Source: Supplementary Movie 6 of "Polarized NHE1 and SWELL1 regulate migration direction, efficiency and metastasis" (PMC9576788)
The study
The authors use microchannels, optogenetics and modelling to test how ion transporters and channels, including the chloride channel SWELL1, take part in the migration of human MDA-MB-231 breast cancer cells.

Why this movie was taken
To activate RhoA locally while watching SWELL1. One live cell is in a collagen-coated channel 10 µm wide and 10 µm high; Entrance is left, Exit right. The authors say it had already moved from left to right before recording, so its leading edge at the start faces Exit. Repeated 488 nm light is applied there; a yellow box outlines the initial area. Light makes OptoGEF, a RhoA activator tagged with mCherry, bind the membrane anchor CAAX-CIBN-GFP. Confocal imaging, same cell in two panels: top, OptoGEF (red); bottom, SWELL1-iRFP in false colour (apparently dark blue low, yellow-white high). The clock is min:sec, from 00:00 to 24:00. Scale bar 10 µm.

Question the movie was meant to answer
Does switching on RhoA at the leading edge affect where SWELL1 is, the cell's shape or its movement, and if so how?

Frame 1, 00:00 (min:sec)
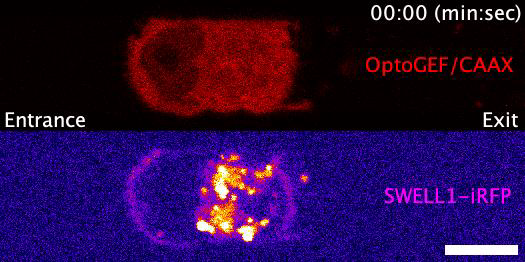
This breast cancer cell is confined in a channel it plugs from wall to wall, so it can move only toward Entrance or Exit. In confined cells, migration can combine actomyosin contraction with ion-driven water flow: solute and water uptake swells the front, while loss at the rear shrinks it. SWELL1 (LRRC8A) is an essential subunit of the volume-regulated anion channel, which lets chloride out with water following. RhoA, acting through ROCK, raises myosin II contractility. Light should bring OptoGEF to the membrane at the Exit-facing front, testing whether RhoA there can reposition SWELL1 and alter shape or direction.

At time zero the system looks close to its unstimulated state. OptoGEF is spread through the cytoplasm with no strong membrane enrichment at the front, and it is weaker in a rounded region toward Entrance, probably the nucleus sitting at the back. The front is blunt, with one thin protrusion along a channel wall, and neither pole shows obvious blebs. SWELL1 outlines both end membranes faintly, so any rear bias is modest in this plane. Its brightest signal is in clusters ahead of the nucleus, probably Golgi, endosomal or lysosomal pools of the tagged protein rather than channels at the surface. One frame cannot show movement; the prior Exit-ward migration comes from the authors.

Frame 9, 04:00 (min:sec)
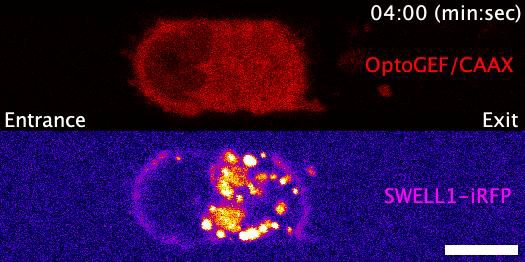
The cell is still crawling toward Exit, with no sign that RhoA is being activated by light. Its front dome gains about 1.3 µm and its wall-hugging protrusion nearly 2 µm over four minutes, while the rear follows by about 0.6 µm, so front and back stay coupled and the cell lengthens only slightly. The front becomes a little more rounded. Fine projections at the rear are probably retraction fibres or small protrusions rather than a new leading edge.

OptoGEF remains cytoplasmic without clear enrichment at the front. In epithelial cells light recruits the same kind of tool to membrane CIBN in under 10 s [PMC5309899], and no stimulation box has appeared, so this is probably a baseline period, though weak recruitment could be missed.

Surface SWELL1 remains faint at both poles. Its intracellular pool is mobile, however: bright puncta shift within 30 seconds, and several now lie along the walls and nearer the front. This probably reflects ordinary vesicle transport, not relocation of surface channels.

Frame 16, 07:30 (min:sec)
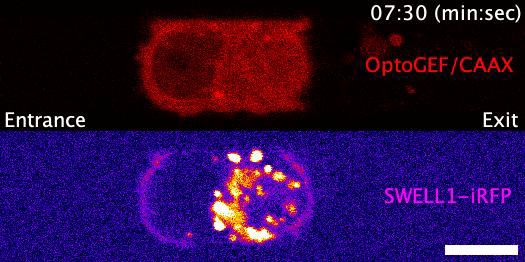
The cell is still in its unstimulated migrating state, but its front is reorganising more than advancing. Between about 05:00 and 07:30 the thin protrusion along one wall withdraws by about 3 µm, while the front's edge at the opposite wall extends by about 2.5 µm. This is probably the normal turnover of actin-driven protrusions as adhesions to one collagen-coated wall are lost and others form. The front dome between them gains less than 1 µm, and the rear follows by about 1 µm with fewer fine projections, so the cell keeps nearly the same length and shows no collapse or blebbing.

OptoGEF remains cytoplasmic without lasting enrichment at the front membrane, and no stimulation box has appeared, so the protrusion's withdrawal is unlikely to be a RhoA response.

SWELL1 still lines both end membranes at similar, faint levels. Its intracellular puncta keep shifting and regrouping beside the nucleus and walls, with no net transfer to either pole.

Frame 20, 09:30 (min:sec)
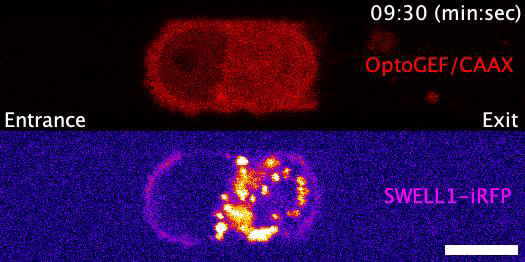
The cell is still in its unstimulated, Exit-ward crawling state. Both poles move forward by roughly 0.5 to 1 µm in two minutes, so the rear keeps pace and length barely changes. Protrusions at the front continue to turn over: the extension along one wall flickers and is gone by 09:30, leaving a rounded shoulder, while the edge at the opposite wall extends by about 1 µm in the final 30 seconds. This probably reflects local cycles of actin assembly and adhesion.

OptoGEF remains cytoplasmic and the stimulation box is still absent, so nothing suggests that RhoA has been activated by light.

Intracellular SWELL1 keeps rearranging. Several puncta near the front cluster, then spread into a short arc about 2 µm behind the leading membrane, probably as vesicles move along cytoskeletal tracks. No fusion with the membrane is visible, and surface SWELL1 at the front does not increase. It looks slightly fainter there than at the rear, but the difference is too close to frame-to-frame variation to call a redistribution.

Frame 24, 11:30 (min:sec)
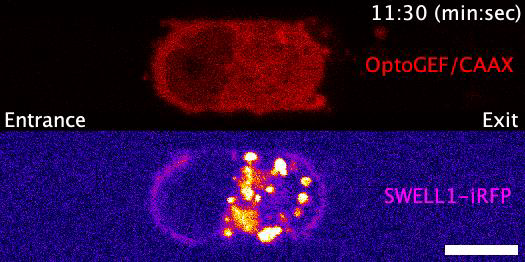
The cell is still crawling toward Exit as one unit, without a RhoA response. Front, nucleus and rear each move about 1 µm in two minutes, so length is preserved and the nucleus is carried along without lagging. A thin strip of cytoplasm stays behind along one wall at the rear, probably still adherent to collagen.

The front keeps remodelling. Its edge along the opposite wall blunts around 10:30, then regrows as a small knob by 11:30, while tiny projections appear near the other shoulder. OptoGEF is brighter in the knob, but the rest of the front membrane shows no enrichment and no stimulation box has appeared, so this probably reflects local cytoplasm or membrane folding rather than light recruitment.

The arc of SWELL1 puncta behind the front resolves into fewer, larger spots, probably vesicles clustering or fusing. Surface SWELL1 now looks similar at both poles, so the slight front dimness noted at 09:30 was probably only fluctuation.

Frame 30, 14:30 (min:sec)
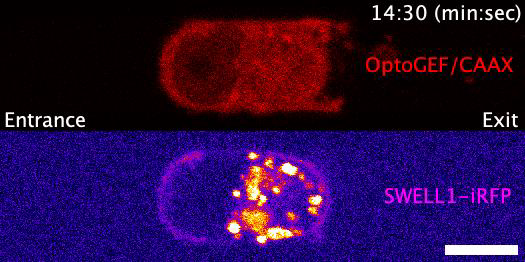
The cell is still migrating toward Exit without a RhoA response, and its front is now reaching along both walls at once. Each wall-hugging protrusion gains about 2 to 4 µm, mostly after 13:00, while the dome between them moves less than 1 µm. This probably reflects actin-driven extension along adhesive collagen, though fluid uptake could contribute unseen. The rear barely moves until about 13:30, then advances roughly 1 µm by 14:30. The strip of cytoplasm left along one wall is drawn in, rounding the rear, so its adhesion to collagen has probably let go. The body keeps nearly the same length, with no blebs at the rear.

OptoGEF shows no enrichment along the front dome, and no stimulation box has appeared. SWELL1 puncta near the front merge and separate, and some now lie within about 1 to 2 µm of the leading membrane. Surface SWELL1 stays similar at both poles, so there is no sign that this traffic changes channel distribution.

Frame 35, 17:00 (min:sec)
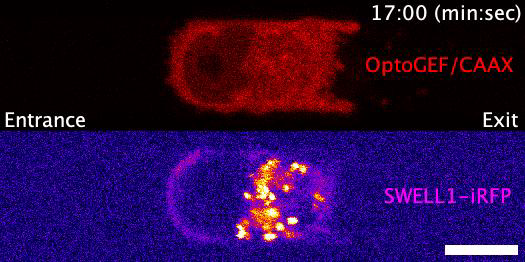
The cell is still crawling toward Exit without a RhoA response, but its two ends are briefly out of step. The front dome stalls until about 16:00 while the rear and nucleus keep creeping forward by roughly 0.6 to 0.8 µm, so the cell shortens slightly. The dome then advances by about 1.2 µm and the rear by about 0.8 µm up to 17:00, restoring most of the length. Retraction therefore continues for a while without matching protrusion, as expected if front and rear are coupled only loosely. The dome meanwhile flattens and becomes ragged, with small projections at 16:30 and 17:00 between the two wall-hugging protrusions. Protrusive activity has therefore spread across the front, probably through actin-driven ruffling. Fine serrations at the rear are probably retraction fibres left as adhesions release.

OptoGEF remains cytoplasmic; its signal in the projections marks their shape rather than recruitment along the front membrane, and no stimulation box has appeared.

SWELL1's thin line at the front becomes broader and patchier, while the rear stays a smooth arc. Membrane folding or tilt through the confocal plane probably explains this better than channel loss. Puncta near the front dim and shrink, from transport, dispersal or leaving focus.

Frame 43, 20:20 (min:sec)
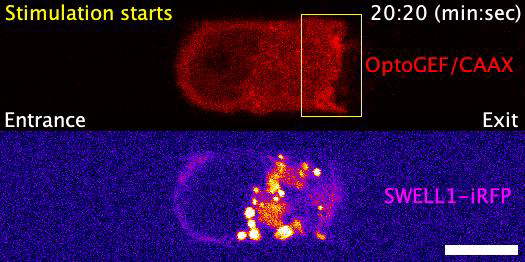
Light has now begun to recruit OptoGEF to the front. The stimulation box is absent at 20:00 and present at 20:10, when OptoGEF is still nearly even; by 20:20 it is concentrated in patches along about a third of the Exit-facing edge and not at the rear. This speed fits CIBN binding, which takes under 10 s in epithelial cells [PMC5309899], and the patchiness probably reflects membrane folds or uneven anchor. The earlier knob was one bright protrusion, whereas these patches span the front as light arrives. RhoA activity is not imaged; ROCK and myosin II should follow, but contraction is not yet visible.

Before the light, the protrusions along both walls shortened by roughly 1 to 2.5 µm, one of them mostly by 18:30, and the ragged front smoothed. This withdrawal is therefore not a RhoA response. The rear crept about 1 µm toward Exit by 20:00 while the middle of the front gained only about 0.6 µm, so the cell had shortened slightly before stimulation.

SWELL1 still marks both poles. Its front signal has spread into a haze reaching about 3 µm behind the edge, and this was already so at 20:00, so it precedes the light and probably reflects membrane folding, tilt or nearby vesicles rather than a response to RhoA.

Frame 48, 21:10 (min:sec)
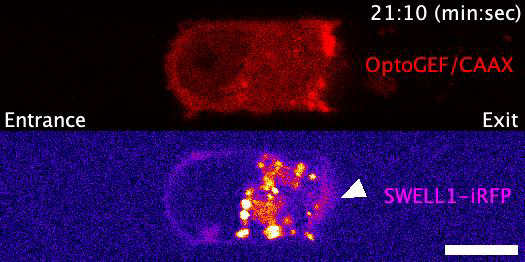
The cell has begun to reverse. After recruited OptoGEF builds up at the old front, to about 1.7 times the cytoplasm behind it, that end retracts by roughly 1 µm toward Entrance while the former rear advances about 1.5 µm, both mostly after 20:40. Nucleus and puncta shift the same way by 1 to 1.6 µm, whereas the bumps in the cell's outline where it presses on the channel wall stay in place, so the cell itself is moving and the stage is not drifting. It is several times faster than the earlier Exit-ward creep. OptoGEF concentrates in a dense patch against one wall, with smaller patches near the other, so recruitment is local but uneven. Probably RhoA, through ROCK, makes myosin II tighten the front cortex, driving cytoplasm backward and opposing protrusion there. Small projections appear at the Entrance-facing edge, but no clear blebs.

The first clear change in SWELL1 is a loss at the Entrance-facing pole: its line there has dimmed by about a quarter to a third since 20:20, much more than the signal in the whole cell. The broad haze at the old front, where the authors' arrowhead points, was present before the light and is not clearly brighter. The balance is therefore tipping toward the new rear because the new front fades, through internalisation, lateral movement, or thinning and tilt of that membrane as it is pushed forward. Vesicle delivery to the old front is not visible.

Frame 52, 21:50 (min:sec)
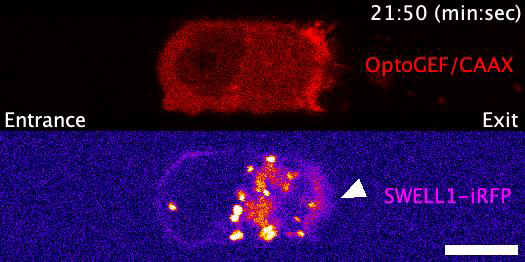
The cell continues its reversal, and the old front is now behaving like a rear. OptoGEF spreads from the dense patch near one wall into a nearly continuous band along the Exit-facing edge, whose shoulders draw inward by about 0.7 and 1.5 µm and leave fine threads, probably retraction fibres. Its middle moves back by about 0.7 µm. Meanwhile the Entrance-facing edge advances steadily by about 1 µm, loses its small projections and fills in along one wall by roughly 3 µm, with no discrete bleb. This fits contraction of the RhoA-activated cortex pushing cytoplasm toward Entrance, though actin growth or water uptake could also drive the smooth advance.

SWELL1 is now clearly biased toward the new rear. The line at the new front has fallen to about 60% of its level before light, while the band at the new rear is only slightly brighter, so the asymmetry still comes mainly from the new front. Gradual bleaching is too small to explain this, but stretching or tilt of the advancing membrane could contribute. One SWELL1 punctum comes into focus and crosses the nuclear region toward the new front, covering about 6 µm in 40 seconds, a speed suggesting motor transport. Vesicle traffic is therefore not directed solely to the new rear.

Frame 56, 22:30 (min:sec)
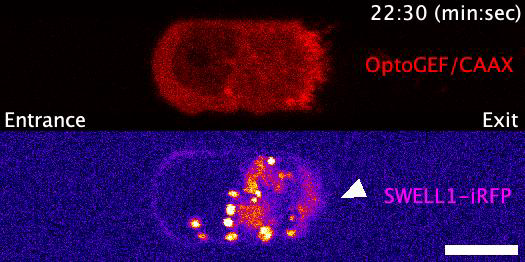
The cell now migrates toward Entrance as a coupled unit. The new front advances by about 0.8 µm in 40 seconds and the new rear withdraws by about 1 µm, so length is nearly preserved. This is still faster than the creep before light. The nucleus and most puncta beside it shift the same way by up to 1 µm, so the whole cell body travels along the channel rather than only its edges.

The corner that filled in along one wall rounds off by 22:00, so that extension was transient. The new front is a smooth dome without discrete blebs, consistent with internal pressure, though actin or water uptake could contribute. At the rear, the OptoGEF band thins around 22:00 to 22:10, then covers more of the edge by 22:20, behind fine threads. This is consistent with repeated recruitment and with RhoA-driven contraction pulling the membrane off collagen.

SWELL1 stays broad and somewhat brighter at the rear and thin at the front. Persistence as that end retracts supports polarisation, but membrane folding remains possible. Two puncta gather beside the nucleus as the one near the new front fades; whether it joined them is unclear.

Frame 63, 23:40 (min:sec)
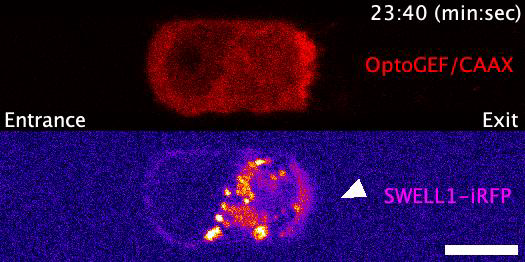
The cell keeps migrating toward Entrance, but more slowly, with its rear closing faster than its front advances. In 70 seconds the smooth front dome gains about 0.7 µm while the rear withdraws roughly 1.5 µm, mostly before 23:00, so the cell shortens by nearly 1 µm. OptoGEF consolidates from ragged patches into a denser, flatter band across the rear, strongest toward one wall, as threads there thin. RhoA-driven myosin II contraction probably compacts this cortex and pulls it off collagen; no blebs appear at the front.

Rear SWELL1 likewise sharpens from a patchy haze into a brighter, continuous arc, nearly twice the level of the thin, faint front line. Persistence as the rear smooths makes simple ruffling less likely and favours enrichment, though compaction of shrinking membrane could also concentrate it. Intracellular puncta regroup along the nucleus and wall, without visible delivery to the rear. The nucleus still lies toward Entrance, now at the leading end, so reversal has not required internal reorganisation.

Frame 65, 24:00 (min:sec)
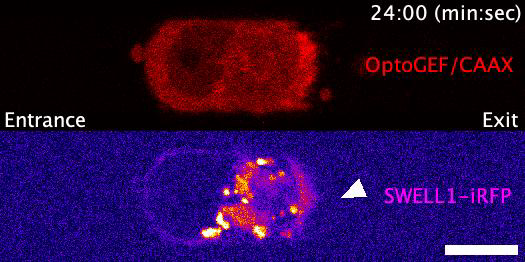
The reversed cell now blebs, a sign of high internal pressure. A small bud barely visible at the Entrance-facing front at 23:50 becomes a round bleb about 2 µm wide by 24:00, filled with OptoGEF-containing cytoplasm and only faintly outlined by SWELL1. RhoA-driven contraction at the rear probably raised pressure until membrane pulled away from the front cortex. A smaller sphere just beyond the rear has no visible link to the cell and no bud before it; similar spheres have floated in the fluid on the Exit side throughout, so it is probably another floating fragment rather than a bleb, and pressure need not be acting at both ends.

The front dome gains about 0.4 µm, but the rear does not withdraw further and its middle bulges slightly. OptoGEF stays concentrated there. Rear SWELL1 becomes patchier and somewhat dimmer than at 23:40, yet remains stronger than at the front. Puncta brighten near it without visible fusion. Reversal and SWELL1 bias thus follow local RhoA recruitment, but this movie cannot show whether SWELL1 drives the reversal.

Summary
A confined cell moves by coupling its two ends. Protrusion and probably water uptake extend the front, while myosin II contraction and probably water loss through SWELL1-containing channels retract the rear.

From 00:00 to about 17:00, this cell crept toward Exit at roughly 0.3 µm/min with little change in length. Its wall-hugging protrusions turned over, OptoGEF stayed cytoplasmic and SWELL1 faintly marked both poles. Those protrusions had shortened by 20:00, before stimulation, and SWELL1 at the front had already spread into a haze.

The stimulation box appeared at 20:10, and OptoGEF reached the Exit-facing membrane by 20:20. Mostly after 20:40 that end retracted and the opposite end advanced, so the cell reversed at roughly 1 µm/min, fastest at first. Bumps in its outline against the wall stayed in place, so the stage did not drift. Local RhoA activation probably contracted this cortex and made it a rear. The new front's SWELL1 line fell to about 60% of its earlier level within 90 seconds of the light, whereas the band at the new rear strengthened later, clearest at 23:40. By 24:00 the new front had a bleb, suggesting raised internal pressure, yet overall length remained near its starting value. By the scale bar the cell is about 13 µm wide in a nominally 10 µm channel, so distances here may be somewhat too large; directions and ratios are unaffected.

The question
Yes for movement, partly for SWELL1. Recruiting the RhoA activator to the leading edge was followed by reversal: that edge retracted and the former rear became a smooth, advancing front that blebbed late (20:20 to 24:00, compared with 00:00 to 17:00). The fixed wall outline, the timing and the opposite direction make this the clearest result. SWELL1 went from roughly equal at the two poles to nearly twofold stronger at the stimulated edge (21:50, 23:40, 24:00). Much of this came from dimming at the new front, about 45% by the end against roughly 20% for the whole cell, so bleaching alone does not explain it; membrane stretching, folding or compaction may contribute. RhoA activity is not imaged, only one cell is shown, and no light-only control is included. This movie cannot show whether SWELL1 drives the reversal. The study's companion movies suggest that it matters: a SWELL1-depleted cell drew OptoGEF to its front and pulled the middle of that edge back, but did not reverse in the following 10 minutes (Movie 7), and recruiting SWELL1 itself to the front was followed by slow reversal (Movie 5). Each shows a single cell.

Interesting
1. SWELL1 becomes biased toward the new rear first by fading at the new front, without visible vesicle fusion at the rear. Channels might redistribute within the membrane or be internalised at one pole; stretching and compaction of membrane are alternatives. Confidence is high for the bias, low for mechanism. Photobleaching recovery, surface-only labelling and a membrane marker for normalisation would help.

2. The nucleus, at the back during Exit-ward migration, leads after reversal, and most bright SWELL1 puncta stay behind it. Cortical polarity may therefore switch without organelle repositioning. Confidence is high for position over these few minutes, moderate for the interpretation. Labelling nucleus and centrosome during longer recordings would test it.

3. The bleb appears at the pole opposite OptoGEF, more than three minutes after recruitment. Pressure may build before membrane detaches from a weaker cortex, or the bleb may be spontaneous. Confidence is low. Labelling myosin and ezrin, inhibiting ROCK, and repeating with SWELL1 knockdown across many cells would separate these.

